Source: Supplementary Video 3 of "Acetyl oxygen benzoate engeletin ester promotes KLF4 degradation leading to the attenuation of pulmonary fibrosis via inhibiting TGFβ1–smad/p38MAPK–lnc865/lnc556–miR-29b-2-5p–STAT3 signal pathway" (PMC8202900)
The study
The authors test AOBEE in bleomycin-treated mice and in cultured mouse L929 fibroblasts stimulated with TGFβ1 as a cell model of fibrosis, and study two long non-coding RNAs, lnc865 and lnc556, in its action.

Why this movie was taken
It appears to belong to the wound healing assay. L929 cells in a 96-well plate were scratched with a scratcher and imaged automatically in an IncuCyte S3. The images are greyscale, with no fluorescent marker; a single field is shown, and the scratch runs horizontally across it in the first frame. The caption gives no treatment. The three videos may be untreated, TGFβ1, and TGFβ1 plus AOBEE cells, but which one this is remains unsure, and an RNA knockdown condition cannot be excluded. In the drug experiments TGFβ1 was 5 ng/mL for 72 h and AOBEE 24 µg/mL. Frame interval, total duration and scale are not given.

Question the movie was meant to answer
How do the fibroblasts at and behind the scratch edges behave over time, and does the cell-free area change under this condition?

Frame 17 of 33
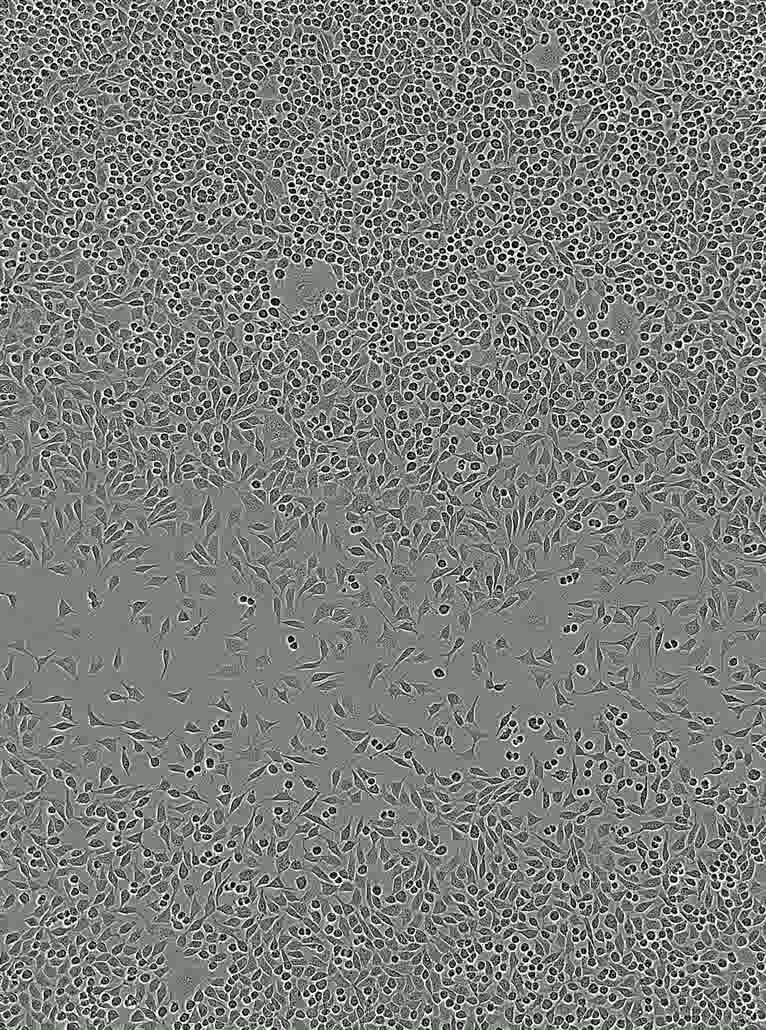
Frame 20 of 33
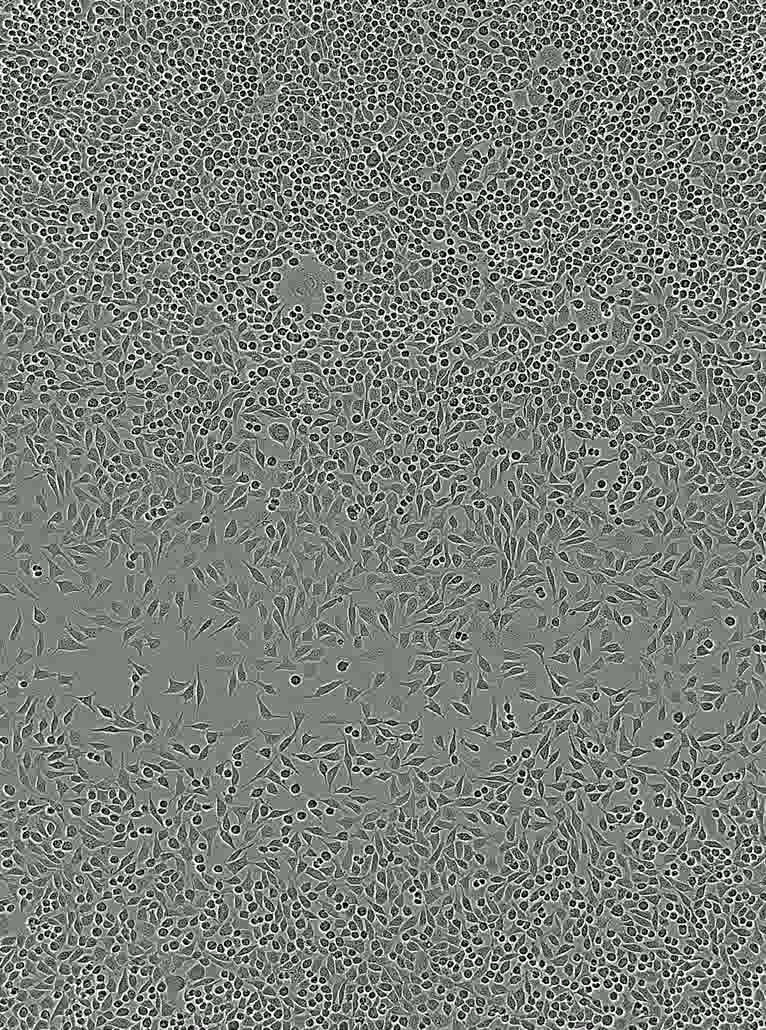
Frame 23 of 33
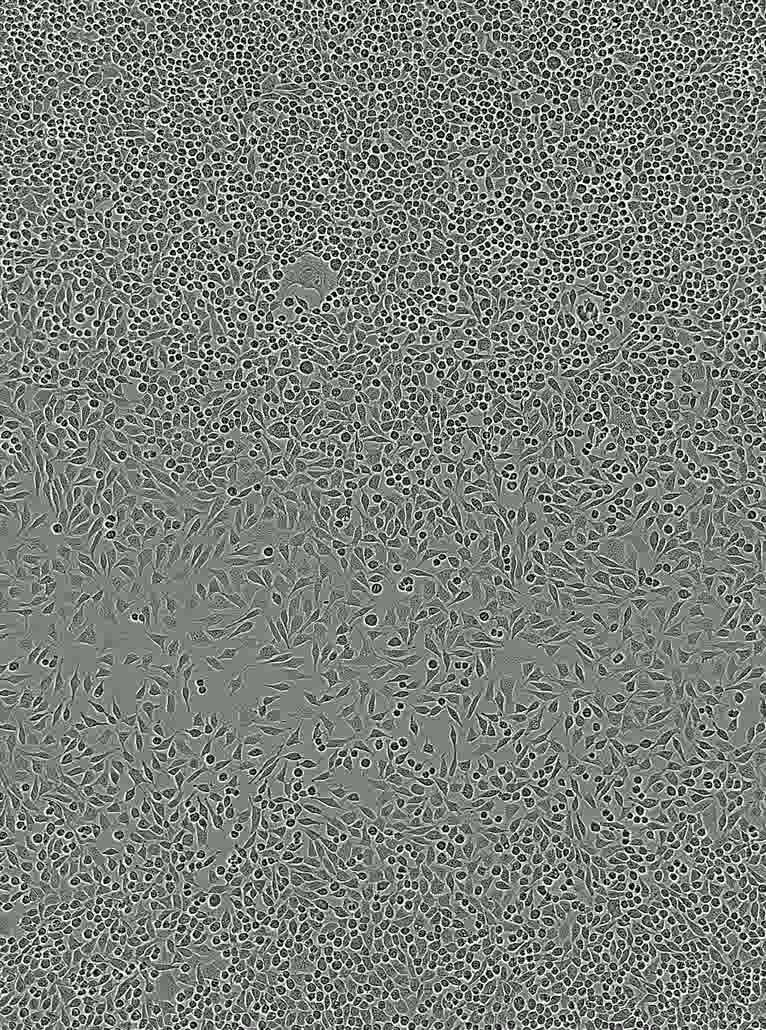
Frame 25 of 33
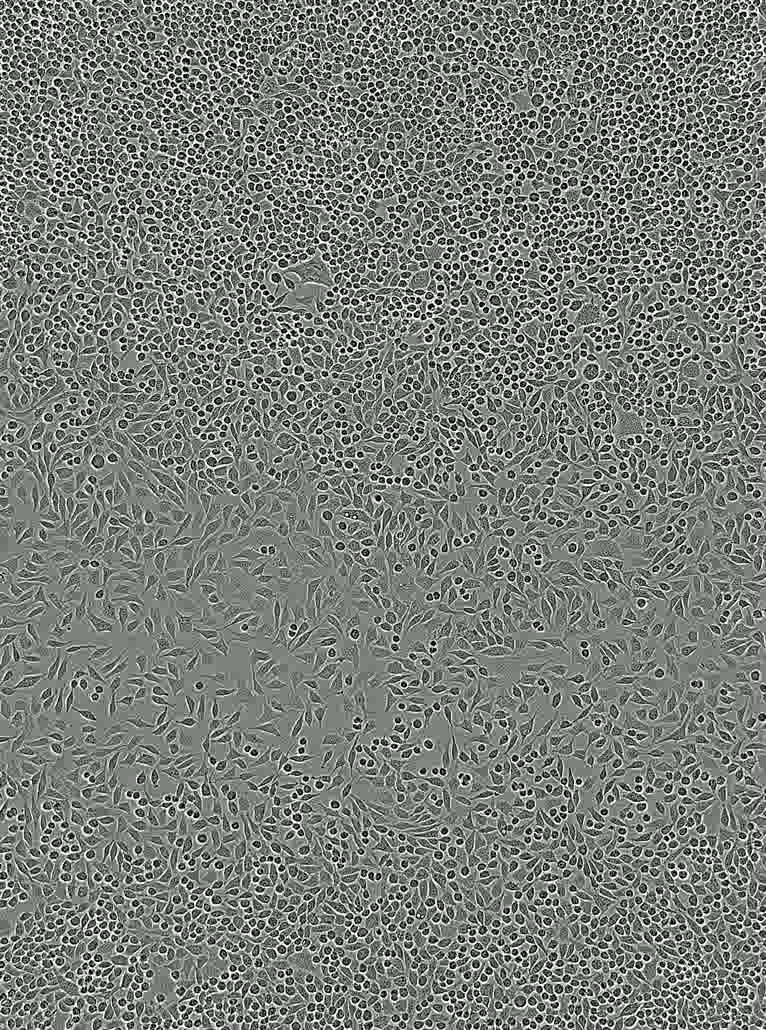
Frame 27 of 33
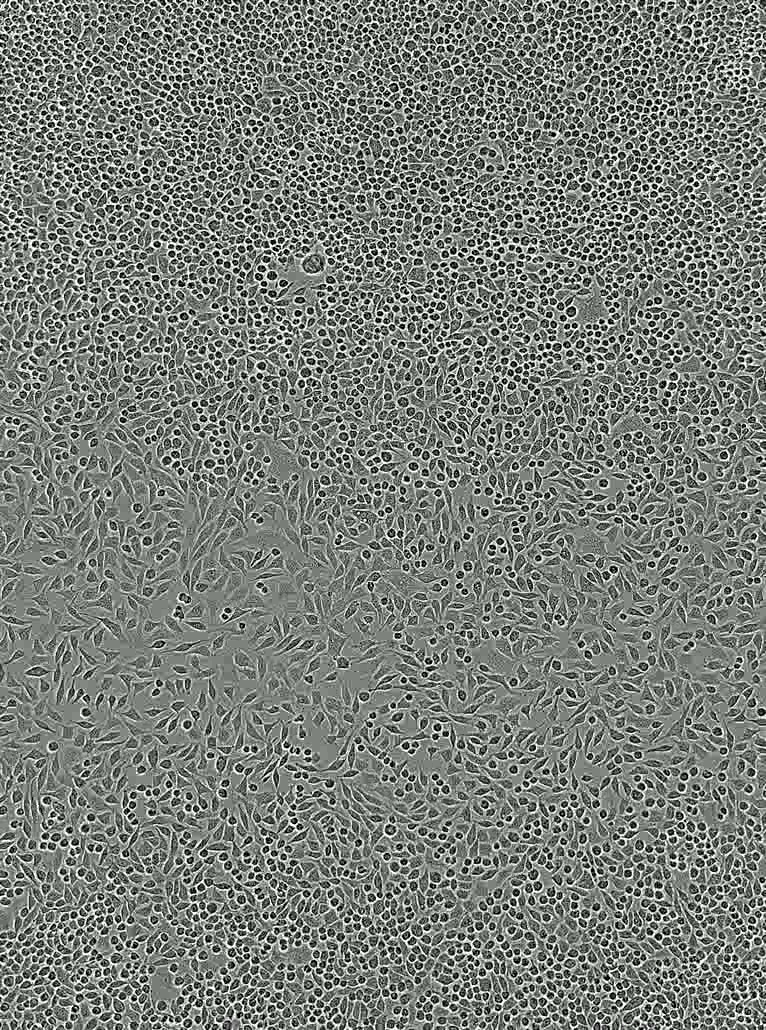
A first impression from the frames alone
A giant rounds, becomes lobed in a ring, then re-spreads as one cell. Seen: flat and granular to frame 21, a large ball at frame 22, a ring-like lobed body at frame 23, a single flat granular cell at frames 24-25. Recovery to a spread shape argues against death. Inference: attempted cleavage whose furrows regressed, or mitotic slippage with cortical blebbing, either of which would keep or raise ploidy. The giant near the upper front shows a similar sequence at frames 20-23, so failed division may be a recurring route.

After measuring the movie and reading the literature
A giant fibroblast rounds up, then flattens undivided
In a scratched fibroblast culture, one giant cell pulled itself into a ball, briefly became lobed, and flattened again in the same place as a single large cell within about three hours, which looks like a failed division although its nuclei could not be seen.

One giant fibroblast behaved as the first reader described. It was flat to frame 21, a compact ball at frame 22, lobed at frame 23 and one dark cell at frame 24, which went on flattening to the end. It stayed within about 3 px, and bright internal borders filled 17% of its middle at frame 23 and none at frame 24. The ball covered 276 px, against a median of 42 px for bright-ringed round bodies. Drift and repeated frames do not explain it. By eye, Fig. 2E shows the same TGFβ1 well at about one frame per hour.

Whether this was a failed mitosis is not tested. Without nuclear or actomyosin labels, and with hourly frames, chromosome condensation, furrow regression, slippage and ploidy are all inference. A test for shed daughters came out mixed: small dark cells within 30 px rose from 15 to 24 over frames 21-24, more than at 96% of background points, then fell to 19, while within 45 px there was no excess. I therefore put an attempted division that left one cell at about 60%, and unequal division with shed daughters at about 22%.

The main support is internal. I followed eight large cells through rounding in this movie. Three split into separate bodies within one frame, so lasting divisions are usually visible. One, the focal cell, clearly returned to a single cell. One rounded for about four frames and then looked fragmented. Three are unresolved: the upper-front cell, which broke into small bodies and then appeared as a smaller single cell beside others; a ball still round when the film ends; and a cell that rounded only at frame 30. These eight were chosen by a detector and by eye, so the fractions are not rates. Failed division as a recurring route is not established.

No comparable ball was found in 0 of 2 other movies, and the detector recovers a pasted copy in 60 of 60 trials in each. Giants at risk were not counted there, so no treatment effect follows.

The paper's passages and both wound-assay figures do not report it. TGFβ1-driven furrow regression on video is known in hepatocytes, and spontaneous failure with mixed later fates in cancer cells. What remains new is one unlabelled L929 example. Nuclear labelling every few minutes, with and without TGFβ1, would decide it.

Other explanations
1) Unequal division: small daughters shed at frame 23-24 while a large remnant re-spreads, about 0.22. For: near-ring (13-30 px) dark-core count 15 to 24 over frames 21-24, 96th percentile of background, and 16 to 24 over frames 22-24, 89th. Against: it falls to 19 at frame 25; no rise beyond background within 45 px (36th and 25th percentile); several of these intervals were tried, so one at the 96th percentile is weak; re-spreading draws the giant's edge inwards and lets neighbours in. 2) Non-mitotic contraction or blebbing under crowding, or a neighbour crawling over the giant, about 0.15. For: small cells touch it, and a dark body lies within the ring at frame 23. Against: the single compact ball at frame 22. 3) Identity swap with the second giant, about 0.03. Against: a large granular cell consistent with it is at (622,337) at frame 21 and an elongated one near (617,347) then (612,358), moving away. 4) Death: the cell stays spread to frame 32; another ball (553,57) looks fragmented at frame 25. 5) Drift or repeated frames: excluded.

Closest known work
Nearest, opened: PMC5125678, TGFβ1-treated cultured mouse hepatocytes fail cytokinesis by furrow regression on video, giving one binucleate cell, with failures captured only in treated cultures. Same: TGFβ1-treated mouse cells, live, one cell at the end. Differs: hepatocytes, nuclei assessed. PMC6721694, opened: human cancer cell lines, spontaneous cytokinesis failure 0.3-0.4%, polyploid cells later divide bipolar, multipolar or die. Same: route and mixed fates. Differs: heat stress, human cells. PMC9957731, opened: polyploid giant cancer cells undergo multipolar or restitution endomitosis and stay single. Differs: ovarian cancer, labelled chromatin and tubulin. PMC3208627, opened: mouse 3T3 and MEF tetraploids divide bipolar or multipolar. PMC4505553, opened: wound fibroblasts of phosphovimentin-deficient mice fail cytokinesis. PMC4891019, abstract only. What is left as new: one unlabelled example in L929 cells. Searches 22, 28 and 33 showed no L929 report in titles or openings.

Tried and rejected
Slow matched filter, permissive filter with 2603 hits and a shape-only threshold that timed out before the third movie were dropped. The filled-contour plus bright-ring version recovered the focal ball. My earlier view that the detector's absence in the other movies reflected low contrast was dropped for the loose version after 60 of 60 spike-in recovery in each. The first shed-daughter count was inconclusive; the background-referenced one gave a near-ring excess at frame 24 but none in the wider ring. The upper-front cell (280,430) was not accepted as a second case: about five or six bright-rimmed bodies at frame 21, then a smaller single cell beside small dark cells.

